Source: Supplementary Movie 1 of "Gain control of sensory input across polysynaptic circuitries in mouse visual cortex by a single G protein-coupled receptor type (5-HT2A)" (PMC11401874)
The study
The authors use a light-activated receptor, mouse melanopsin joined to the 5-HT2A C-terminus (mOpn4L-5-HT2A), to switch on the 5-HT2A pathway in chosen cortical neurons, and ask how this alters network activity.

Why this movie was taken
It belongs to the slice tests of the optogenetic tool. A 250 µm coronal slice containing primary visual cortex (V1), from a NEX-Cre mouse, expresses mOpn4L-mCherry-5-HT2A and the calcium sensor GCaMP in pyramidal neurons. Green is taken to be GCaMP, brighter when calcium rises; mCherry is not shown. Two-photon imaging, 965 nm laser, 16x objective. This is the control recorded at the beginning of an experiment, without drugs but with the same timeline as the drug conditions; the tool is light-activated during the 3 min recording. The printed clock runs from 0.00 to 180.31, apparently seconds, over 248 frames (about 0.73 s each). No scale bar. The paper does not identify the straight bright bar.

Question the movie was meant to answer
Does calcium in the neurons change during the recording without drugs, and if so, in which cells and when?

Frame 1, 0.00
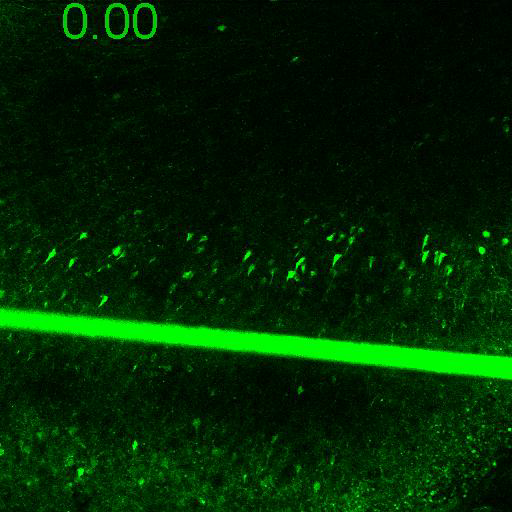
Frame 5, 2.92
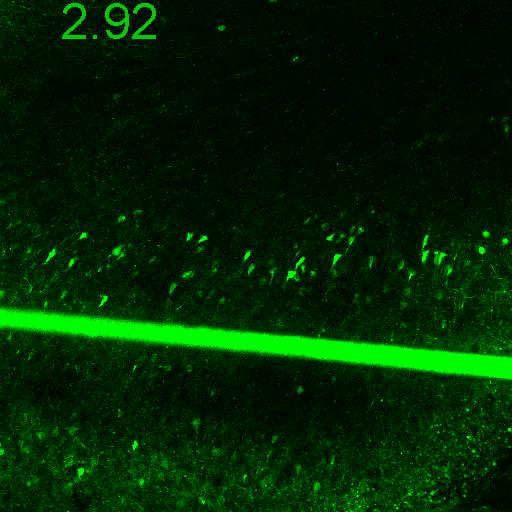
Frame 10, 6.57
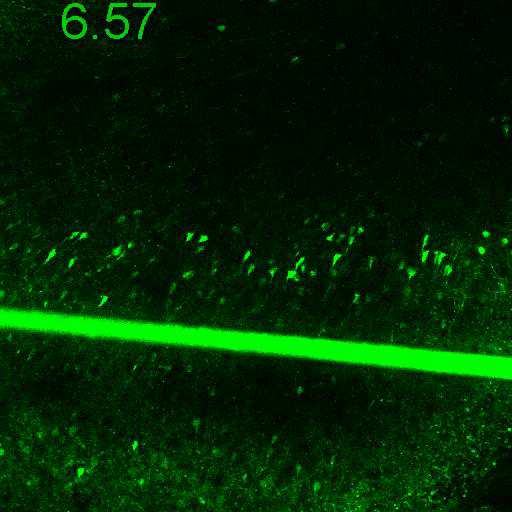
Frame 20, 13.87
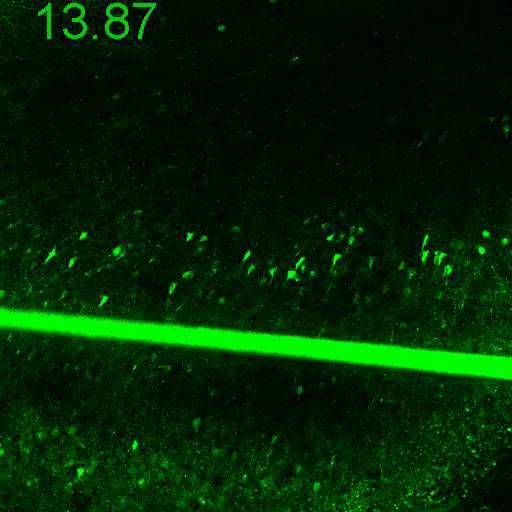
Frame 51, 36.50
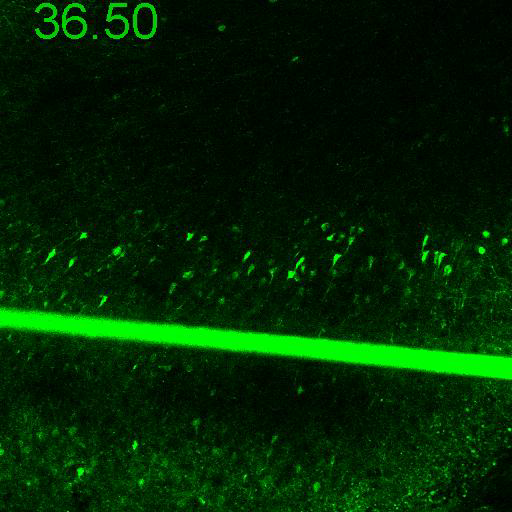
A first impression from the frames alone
Opening calcium wave with a separate delay in each cell rather than one synchronous burst. Seen (notes 1-3): at least fourteen well-separated band somata start between about 2 and 6.6 s. The first cells are already dimming at 3.65 while others have yet to start, and immediate neighbours hold their level. Established: a Gq cascade has a built-in delay that should vary with receptor number, PLC activity and store filling; a synaptic network burst would normally start cells much closer together. Inference: the spread may be a distribution of cell-autonomous delays after the imaging laser itself begins to activate the chimera, so the movie could hold a per-cell readout of receptor signalling strength. Loose synaptic spread, laser heating or chance bunching remain possible. Light onset is not marked.

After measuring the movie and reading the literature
Light-switched neurons answer one by one, seconds apart
When the imaging laser comes on and activates the light-sensitive serotonin-type receptor, single neurons light up at their own moment about 1.5 to 7 seconds later with no detectable order in space. A similar start-up wave is seen with spikes and synapses blocked, and none is seen in the two recordings in which the receptor's downstream enzyme is blocked.

In the drug-free opening movie fifteen neurons brighten in the first 6.6 s. They do not do so together: onsets run from 1.5 to 6.6 s, and two cells have peaked at 2.9 s while eight have not begun. Bunching at the start is far beyond chance (15 against 1.6 expected) and the image does not move. The observation stands, with 13 rather than 14 cells in the band.

What cannot be tested comes first. There is no GCaMP-only slice, no mCherry per cell, no varied light onset, and each drug condition is another field. The reader's strongest idea, that delay measures signalling strength, came out against: delay against amplitude changes sign between movies.

Imaging and activating light appear to be the same 965 nm beam. The Methods have slices rest for 10 min to avoid prior melanopsin activation and call activity before 20 s light-activated, so frame 1 is effectively light onset.

The sibling movies help. The wave appears in 3 of 3 movies with PLC intact, TTX plus CNQX included, and in 0 of 2 with U73122, although the slice given U73122 alone is otherwise lively (2 early onsets against 3.2 expected). Under TTX plus CNQX the scatter (MAD 1.8 s) is no smaller than in the controls (0.7 and 1.5 s). Four later bursts are tight (MAD 0.02-0.33 s) and ordered by distance, which none of the three opening waves is.

I therefore favour differing delays in each cell after Gq activation over synaptic spread, heating or chance. This is inference. Against it: the first movie alone is not reliably looser than every late event (p 0.29 and 0.45 against two of five); 1 uM CNQX may leave coupling, since that movie holds a distance-ordered event near frame 195; a weak spatial wave there could be missed (power 0.48). Uneven light dose remains open. I first thought that wave cells and burst cells were different sets in the end control, but their overlap equals chance over all measured spots, so I dropped it.

The paper reports the wave and its PLC dependence as means and fractions (Fig. 1h-i, Extended Data Fig. 1); I found no onset distribution. It reads amplitude at 7.2-7.9 s, after the peaks of the opening cells in this movie. Cell-to-cell delay without spatial order is known for ATP in cultured cells (PMC5199124). This is a new case of a known behaviour, of moderate interest.

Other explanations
1. Synaptic recruitment shapes the spread (15%). For: M1 is drug-free, rises are fast, its spread is narrower than M3's (Levene p 0.056), and M1 is not significantly looser than some late events. Against: the wave remains and is at least as scattered under TTX+CNQX, without distance order. Caveat: CNQX is only 1 uM and M3 has a distance-ordered event near frame 195 (12 cells, p 0.005), so M3 is not wholly uncoupled; planar-wave power in M3 is only 0.48 for a wave carrying half of the variance.
2. Uneven laser dose by depth or position as chief cause of the delays (15%; compatible with receptor activation). Delay vs radius rho 0.28 (p 0.31), 0.03, 0.17; vs neuropil brightness 0.25, -0.23, -0.26, none significant. Cell depth unknown.
3. Laser heating or a scan-onset mechanical effect (5%). For: also starts with the scan. Against: absent in M4, where spiking is intact and PLC blocked; but different field, n=1, and U73122 has off-target effects.
4. Chance bunching (<1%): 0 of 2000 shifts in each of three movies.
5. Movement or display artefact (<1%): shifts 0.27 px or less in all five movies.

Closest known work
Nearest opened: PMC5199124: single-cell calcium responses to ATP in culture; latency to half-maximum and to maximum vary widely, cells with similar features are not spatially correlated, and variability in IP3R response explains most heterogeneity. Same: scattered delays without spatial order after a common stimulus. Left as new: cortical pyramidal neurons in slice, an opsin-driven Gq receptor, persistence under TTX/CNQX.
PMC11401874 (source, opened): the same wave as means and fractions; no per-cell timing found.
PMC6376006 (opened in passages): earlier CaMello-5-HT2A tool; light-evoked, PLC-dependent calcium in cortical neurons with TTX/CNQX, transients at randomly distributed dendritic sites. Differs: dendritic domains, 10 cells, no population onset timing in the passages read.
PMC11974792 (opened in passages): two-photon melanopsin activation in HEK cells; individual transients vary widely in rise and decay fits, averages are used.
PMC12831606 (search abstract only): imaging laser excites opsins in all-optical work.

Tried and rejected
Delay as a signalling-strength readout: signs differ between movies. Opening and burst cells as separate sets in M2: first looked almost disjoint, but overlap equals chance over all ROIs (2 of 22, 3 of 17, 2 of 14), so dropped. Burst SDs of 0.09-0.25 s came from narrow windows; in equal windows SD is 1.26 and 0.91 s for the M2 bursts because of stragglers, while MAD is 0.02-0.04 s, so MAD is now used. Opening SDs are also bounded by the 12-frame window (uniform would give 2.5 s). M1's late cluster at frame 209 is as loose as its opening (SD 1.73 s, 7 cells). M2's frame-15 burst follows distance only weakly (p 0.064). Frame-2 events in M5 and under M3's clock excluded. Matching M2 to the mCherry panel of Fig. 1g failed: print too coarse. Ten searches gave no per-cell onset study of a Gq opsin in cortical neurons; titles and abstracts only.

